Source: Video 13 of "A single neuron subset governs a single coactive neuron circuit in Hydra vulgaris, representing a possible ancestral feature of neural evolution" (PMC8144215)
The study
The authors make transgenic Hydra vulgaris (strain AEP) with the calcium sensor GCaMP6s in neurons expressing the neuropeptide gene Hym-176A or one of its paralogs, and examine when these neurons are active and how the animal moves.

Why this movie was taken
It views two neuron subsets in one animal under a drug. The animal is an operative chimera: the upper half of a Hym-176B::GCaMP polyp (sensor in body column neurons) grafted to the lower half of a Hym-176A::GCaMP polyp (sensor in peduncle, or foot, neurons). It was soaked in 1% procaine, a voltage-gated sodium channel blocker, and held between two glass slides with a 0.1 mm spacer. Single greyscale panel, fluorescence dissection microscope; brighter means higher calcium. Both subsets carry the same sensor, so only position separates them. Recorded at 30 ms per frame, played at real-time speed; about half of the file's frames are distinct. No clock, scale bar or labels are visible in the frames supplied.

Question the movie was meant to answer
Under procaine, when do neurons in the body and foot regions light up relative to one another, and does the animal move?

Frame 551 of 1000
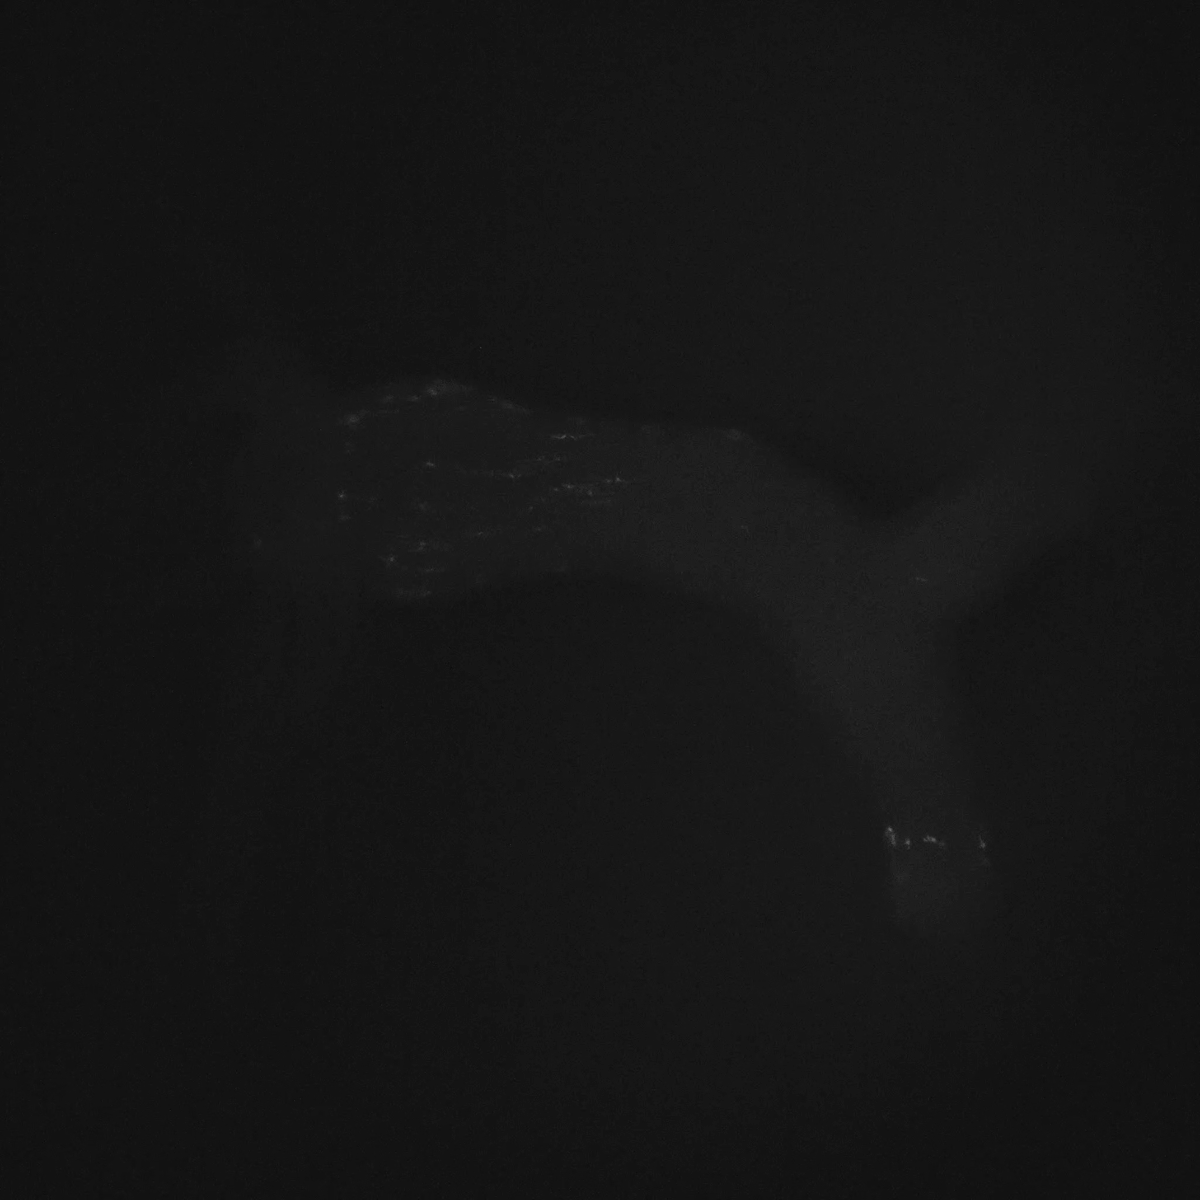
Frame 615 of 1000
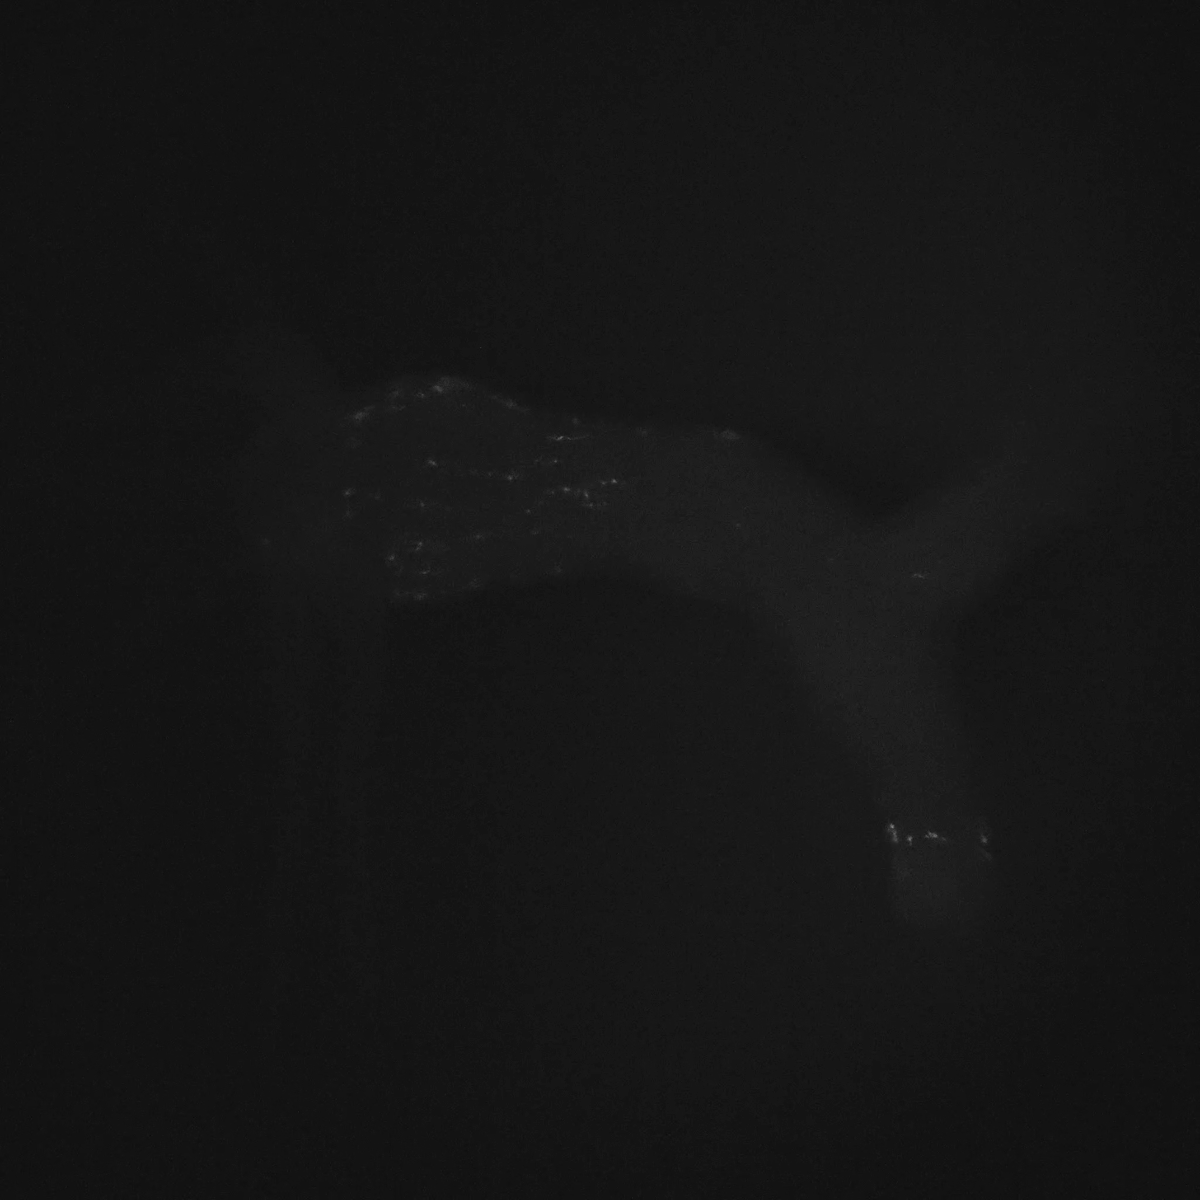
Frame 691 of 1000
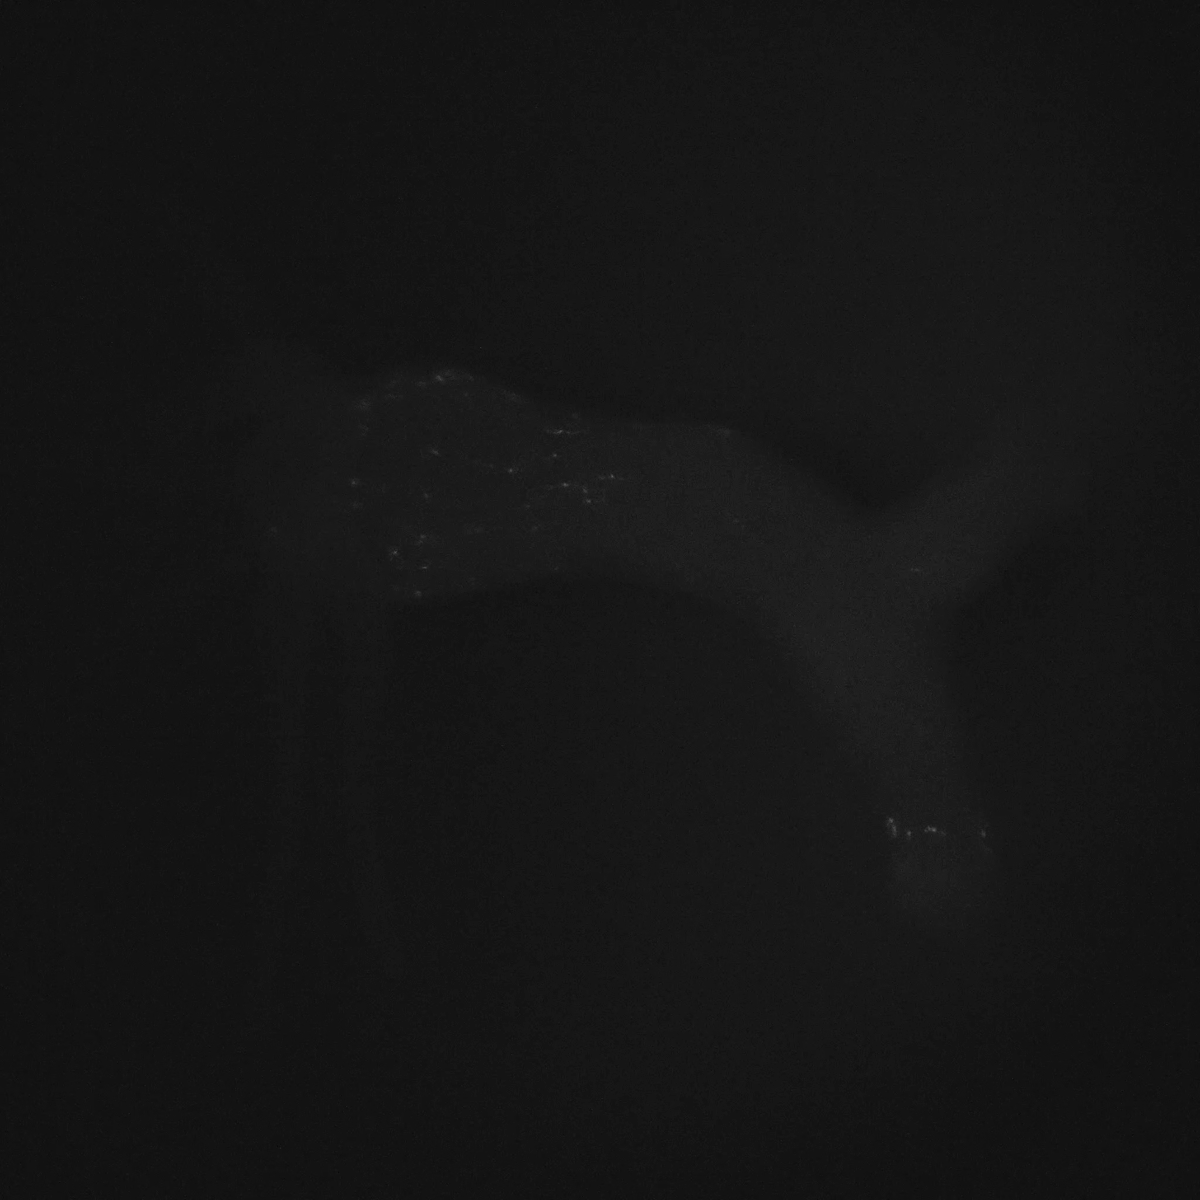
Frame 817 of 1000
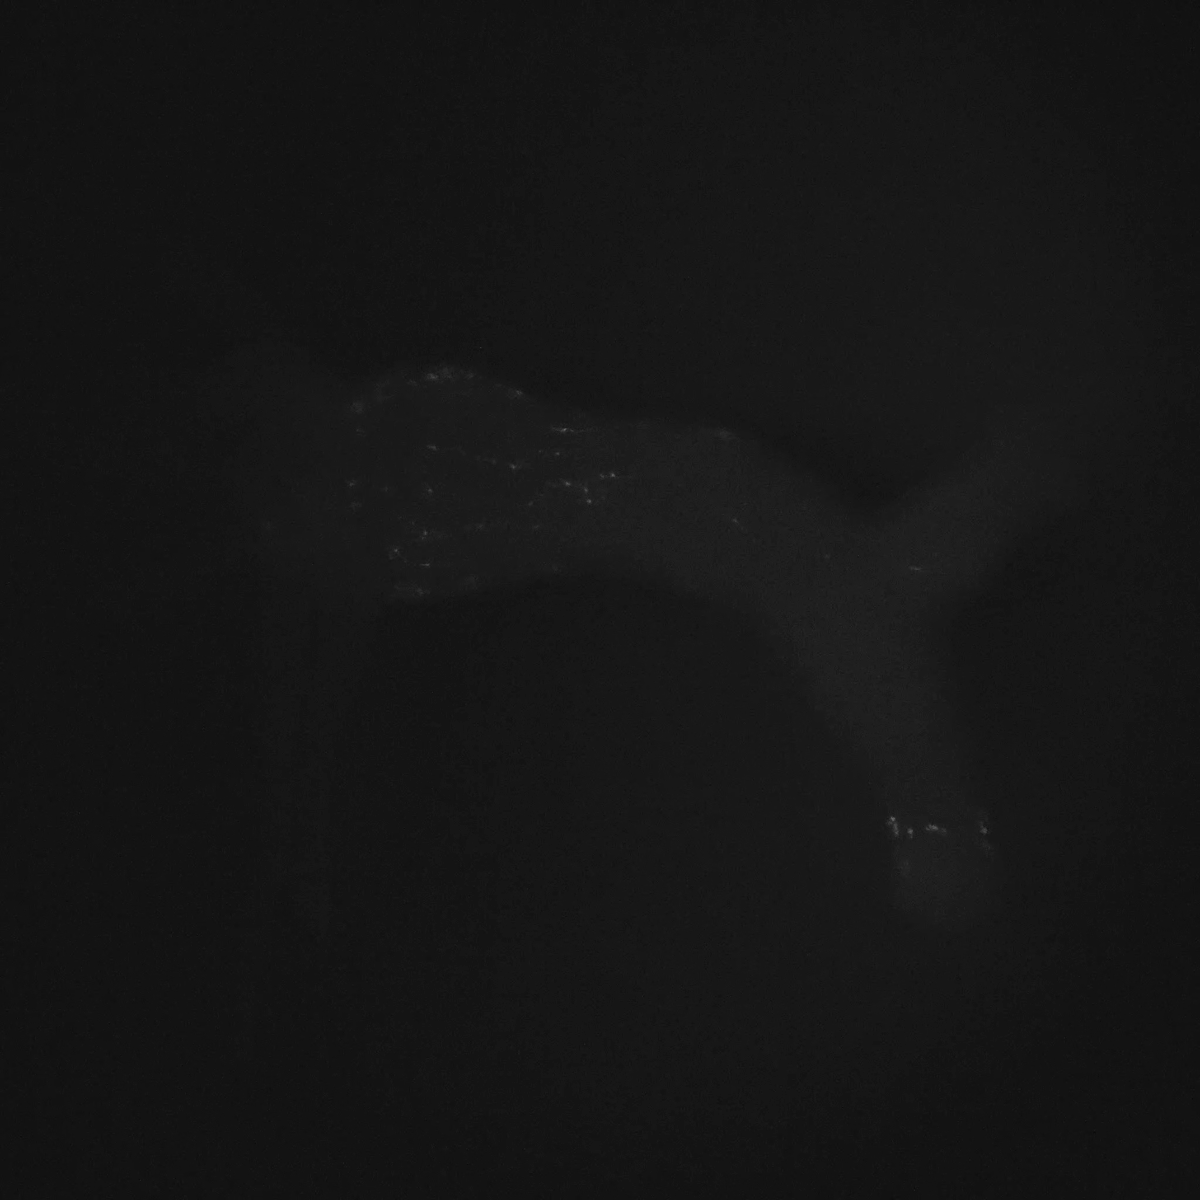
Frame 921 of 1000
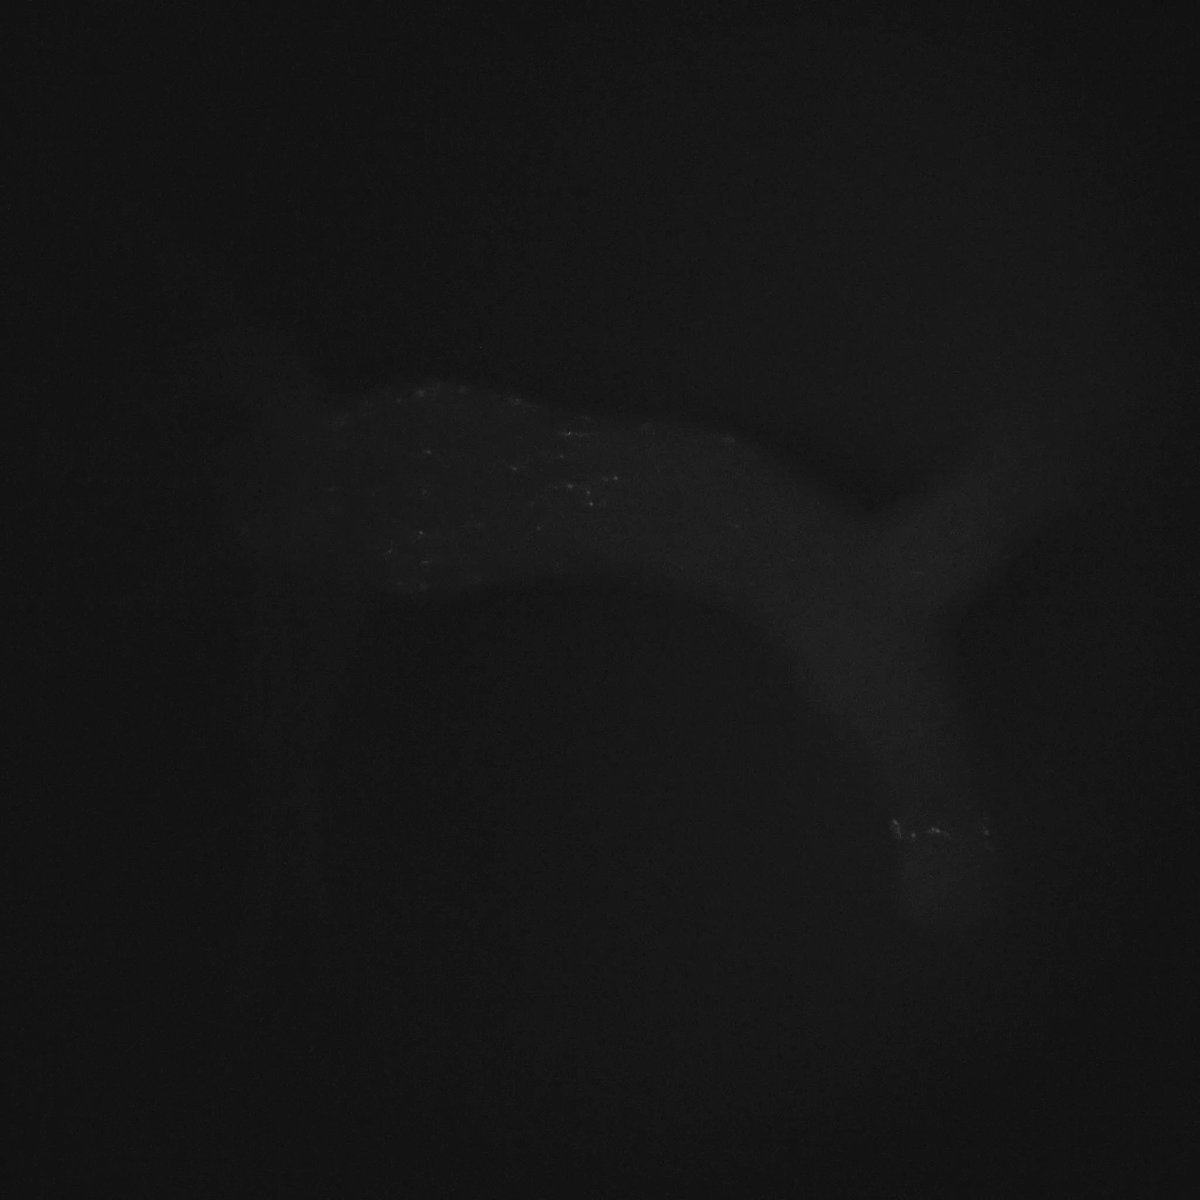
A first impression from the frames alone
A neuron at the bud base fires with the column, ahead of the parent's peduncle. Seen: a separate speck near the bud base rises with the column in volleys three, four and five, and fades between them. Inference: it sits well beyond the main lit column group. It could be a Hym-176B neuron carried footward across the graft by tissue displacement. More unusually, since established work shows that a bud builds its own foot at its base, it could be a Hym-176A neuron of the bud's new peduncle. In that case a Hym-176A cell would be firing on column timing, which would tie the lag to position or circuit rather than to subset.

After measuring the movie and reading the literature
Stray body-column neuron beside the bud, probably
One glowing cell at the base of a Hydra's presumed bud flashed with the body nerve cells, ahead of the foot ones, in all five volleys where the two could be told apart, and is most likely just an outlying body-type cell, although its type was not tested.

What cannot be tested comes first: both neuron subsets carry the same green sensor and the graft line is unmarked, so the identity of this cell is inferred. What can be tested is timing, in one cell of one animal.

In Hydra the body column and foot are run by separate nerve subsets. Under procaine the column fires first and the foot about a quarter of a second later. A spot at the base of a presumed bud is real: elongated, moving with tissue, with calcium-like steps and decays. In 5 of 5 volleys where column leads foot, it rises within 3.5 frames of the column and 7-15.5 before the foot, and its trace shape fits the column better each time. It also steps up at the one spike the column fires alone, beyond 182 of 182 shifted windows, while the foot falls. The paper plots that spike at 16.31 s but leaves the spot, visible in Fig. 3G, unnumbered.

Some measurements are weaker or point the other way. In the fourth volley the foot trace fits slightly better. At the column-only spike the spot's onset is about six frames late and loosely fitted. The neighbouring spots that might link it to the column are faint: 2 of 4 pass the column-only test, and only one timed spot lies in the long gap. Lower-column cells lag more in Fig. 5C than this spot does.

The simplest reading is a column neuron at the parent-bud border. Hym-176B cells occupy the lower column in the pure line and trail towards the foot in the untreated chimera. The first reader missed another ordinary option: Hym-176A is weakly expressed in column neurons, and the pure Hym-176A animal shows faint body spots. A Hym-176A-sensor cell on column time would then be expected, and would not separate timing from subset.

The unusual reading, a bud foot neuron captured by the parent's column circuit, survives at about 8%. The bud shows no constriction, while published bud foot-neuron activity appears only when the connection is thin. In 2 of 2 budding peduncle-line movies here, bud-foot cells form clusters with their own volley pattern.

The nearest known result is the source paper's own lag. What is left as new is one unnumbered cell obeying it. A two-colour chimera or double in situ would settle its identity.

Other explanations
1. LOWER-DONOR ec1A CELL WITH WEAK Hym-176A SENSOR (about 24%, included in the 85%). For: Hym-176A is expressed, much less than Hym-176B, in column ec1A neurons; the pure Hym-176A animal shows faint body spots (top five about 5-9.5, outside about 2, peduncle about 91). Against: here the speck is about a third of the main peduncle contrast, brighter than that ratio, though the line is F0 and may be mosaic.
2. NEW BUD FOOT (ec5) NEURON ON COLUMN TIME (about 8%). For: position; first N1 neurons appear isolated at the bud base at TP5 (PMC13690700). Against: no constriction (bud width 113 px at base, 103-126 along it, blurred edges), whereas bud N1 activity was seen only in some TP6C buds; bud-foot cells in 2 of 2 movies here are clusters off the parent's volley pattern (paper).
3. BUD'S OWN COLUMN-TYPE NEURON still coupled to the parent (about 5%). Early buds contract only with the parent. Inseparable at the border.
4. NON-NEURONAL, GLARE OR MOTION (about 2%). Against: shape, step-and-decay trace, blank patch without the column-only step.

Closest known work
NEAREST: PMC8144215 (source, opened). Same movie; reports the column-first lag, column-only spike and independent bud circuit. Left as new: only that one unnumbered cell at the bud base follows the column rule.
PMC13690700 (opened in passages): first N1 (ec1A/ec5) neurons isolated at the bud base at TP5, activity only in some TP6C buds, early buds contracting with the parent. Same site; no procaine or column-peduncle lag.
PMC11452936 (opened in passages): 88% of contraction-active transgenic peduncle neurons are ec5, the rest likely ec1A extending from the column. Same mixing idea; no drug or bud.
PMC8324302 (opened in passages): oral and aboral networks; no bud cell.
Chimera and displacement searches gave no title or opening describing this; those hits were not opened.

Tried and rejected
Artefact: blank patch has no column-only step. Drift: tracked, about 10-20 px. Repeated frames: all consecutive kept frames differ. 'Lone cell': partly rejected, but only 2 of 4 neighbours pass the column-only test. 'Only volleys three to five': rejected. V4: cannot separate the groups, leans -1.6 to peduncle. Free-sign shape fit: discarded because the falling peduncle trace could be inverted; rerun with positive scaling. Spot (940,562): too near noise. Footward delay along spots: not resolvable at this sampling. First projection failed for memory and was redone.

